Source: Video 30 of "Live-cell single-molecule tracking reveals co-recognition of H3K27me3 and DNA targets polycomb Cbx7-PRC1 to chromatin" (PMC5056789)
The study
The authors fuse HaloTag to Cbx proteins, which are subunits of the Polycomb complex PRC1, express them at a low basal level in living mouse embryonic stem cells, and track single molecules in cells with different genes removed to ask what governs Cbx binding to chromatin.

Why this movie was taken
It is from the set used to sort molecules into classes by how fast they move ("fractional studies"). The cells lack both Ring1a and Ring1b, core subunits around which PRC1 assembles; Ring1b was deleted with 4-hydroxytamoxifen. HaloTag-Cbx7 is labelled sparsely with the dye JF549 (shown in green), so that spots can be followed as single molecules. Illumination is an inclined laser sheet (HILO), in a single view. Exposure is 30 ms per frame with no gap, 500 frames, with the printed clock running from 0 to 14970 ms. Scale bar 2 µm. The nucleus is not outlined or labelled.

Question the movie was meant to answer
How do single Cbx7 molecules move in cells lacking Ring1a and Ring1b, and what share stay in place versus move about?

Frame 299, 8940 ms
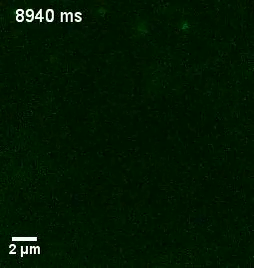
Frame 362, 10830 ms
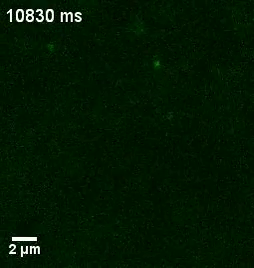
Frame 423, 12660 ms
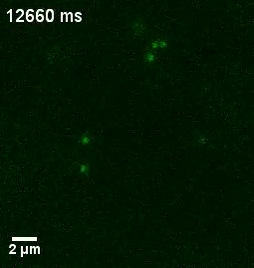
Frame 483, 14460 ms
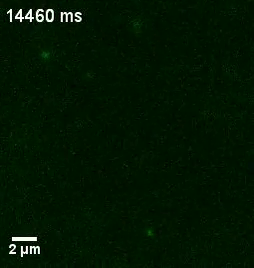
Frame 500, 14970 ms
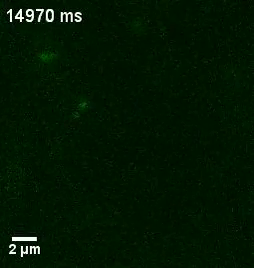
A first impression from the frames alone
A holding place is vacated and filled again within a fraction of a second, with a second molecule beside it. The central holder stays from about 11040 to 12480 ms and is lost by 12570 ms. A second molecule has been beside it since 12360 ms. At 12660 ms the nearest compact molecule is about 0.8-0.9 µm away, yet at 12810 ms a compact molecule is back within roughly 0.2 µm of the vacated place. It is gone by 13230 ms. Inference: the neighbour may have taken over the freed site, or the original molecule hopped off and returned. Either would suggest a small patch with several Cbx7-binding nucleosomes that favours rapid recapture. The notes cover the loss but not the reoccupation.

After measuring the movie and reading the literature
Apparent refilling is one passer-by, one exposure
A stuck Polycomb protein molecule vanishes and another seems to refill its place 0.3 s later, but frame-by-frame tracking shows a drifting molecule that crosses the spot for one 30 ms exposure and leaves.

The claim was that a binding place for Cbx7, in a mouse stem cell without Ring1a and Ring1b, is vacated and filled again within a fraction of a second. In the one event examined, the loss is real (1 of 1) and the refilling is not (0 of 1). Telling exchange from return needs two-colour labelling and cannot be done here.

A molecule stays at one place from clock 11040 to 12480 ms, in 49 of 49 exposures, with 0.06-0.07 µm scatter. A second settles 0.64 µm away from about 12390 ms, and a third, unnoticed by the first reader, arrives by 12480 ms. The three mix for four exposures; then the place is dark. Whether the holder unbound, bleached or left focus is untested.

The spot at 12810 ms is indeed 0.17 µm from the old place, but it is the only full-threshold visit to the end of the movie. From 12720 to 12930 ms its distances are 0.70, 0.44, 0.37, 0.17, 0.60, 0.37, 0.74 and 0.93 µm. It steps 0.20-0.47 µm per exposure (D about 1.0 µm²/s), while the holder stepped 0.07 µm (median), and its image is wider than 98% of holder images. It pauses only afterwards, 1 µm away. Its speed is that of the paper's fast class.

Chance suffices: mobile molecules passed within 0.20 µm of 32% of nearby points, and simulated walkers hit in 8-23% of runs, 16-41% for two.

Several measurements lean the other way. Brightness jumps between frames 427 and 428, so the path may join two molecules; weak signal lingers near the site for two more exposures; and a molecule wandered within 0.75 µm of the place before the steady hold. Across movies, loosely counted returns exceed nearby control places (28% vs 6% here), but pinned H2A does the same (50% vs 1%). With three empty exposures required, returns are 3/38 here (this event included), 0/27 in Bmi1/Mel18-null cells, 2/21 in wild type, 1/26 for H2A (no difference, p 0.49-0.64) and 0/26 in the residence movie of the same genotype. These counts are small and cannot exclude rare recapture.

The source paper's Figure 5, its supplement, and the tables pool molecules into classes and dwell times. The passages and figures examined show no returns to places. Return of compact searchers is already described (PMC4095940). Nothing new is left: handover or a sticky patch is not supported, though a contact shorter than one exposure is possible.

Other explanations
(a) Neighbour took over the site (about 3%). For: a neighbour was 0.64 µm away. Against: nothing stays at the site; identities are lost at frames 418-421.

(b) The original molecule hopped off and returned to bind briefly (about 5%). For: a mobile spot after the loss may be it; faint residual at frames 429-430. Against: one-exposure visit, which chance explains.

(c) A patch of several Cbx7 sites favouring recapture (about 5%, may overlap a and b). For: a spot wandered within 0.75 µm of the place before the steady hold (frames 349-368); mobile detections within 1 µm were 0.17/µm²/frame against 0.014 within 6 µm, though the window was chosen for its crowding and the wide circle includes areas with few molecules. The loose return count (28% in main vs 6% ring) also looks like recapture, but H2A gives 50% vs 1%, so it cannot tell recapture from blinking and broken tracks.

(d) Drift, splice or display artefact (<1%): steady upper holder, no duplicate frames.

(e) Two different molecules at frames 427 and 428 (a few per cent): would change the path, not the one-exposure visit.

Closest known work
Nearest: PMC4095940 (opened, passages): compact searchers such as P-TEFb return to places already visited; same idea as the claim, but another protein and statistical.
PMC5056789 (source, opened): same cells and protein, pooled mobility and dwell times; no site-level returns in the parts read.
PMC10575952 (opened, passages): transient trapping at about 100-150 nm for p53, CTCF and H2B, and cites guided exploration for Cbx2; measured from angles over many tracks, not Cbx7.
PMC5970213 (opened, passages): Cbx7 search time about 64 s in mES cells; population estimate, no local recapture.
PMC7873255 (opened, passages): CBX7 and PCGF2 18% bound in mES cells; no rebinding at a vacated place in the passages read.
Left as new: nothing, since the refilling is not there.

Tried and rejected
- Loose return test (any detection within 0.24 µm, 3-22 frames after a holder ends): main 11/39, Bmi1/Mel18 dKO 16/28, wild type 8/21, H2A 13/26; ring controls 0-9%. Above ring in every movie, which on its face favours recapture; rejected because H2A, stably incorporated, scores as high.
- Strict test (3 truly empty exposures first): 3 of 20 emptied places in main, 0 of 9 Bmi1/Mel18 dKO, 2 of 11 wild type, 1 of 9 H2A. Underpowered; about half of holder ends could not be scored. It does find a real long return (18 consecutive frames, H2A).
- Same genotype, residence movie (media32): 0 of 7 emptied places, ring 1 of 69; with shorter holders (5 frames) 1 of 9 vs 2 of 94, too few to decide; its frames have a 170 ms dark time, so windows differ.
- Intensity steps to count molecules: fits merge and split at frames 418-424.
- Free-fit width of 3.2 px at frame 428: replaced by a uniform fit, 2.49 px.
- Local mobile density as proof of a trap: window chosen because crowded.

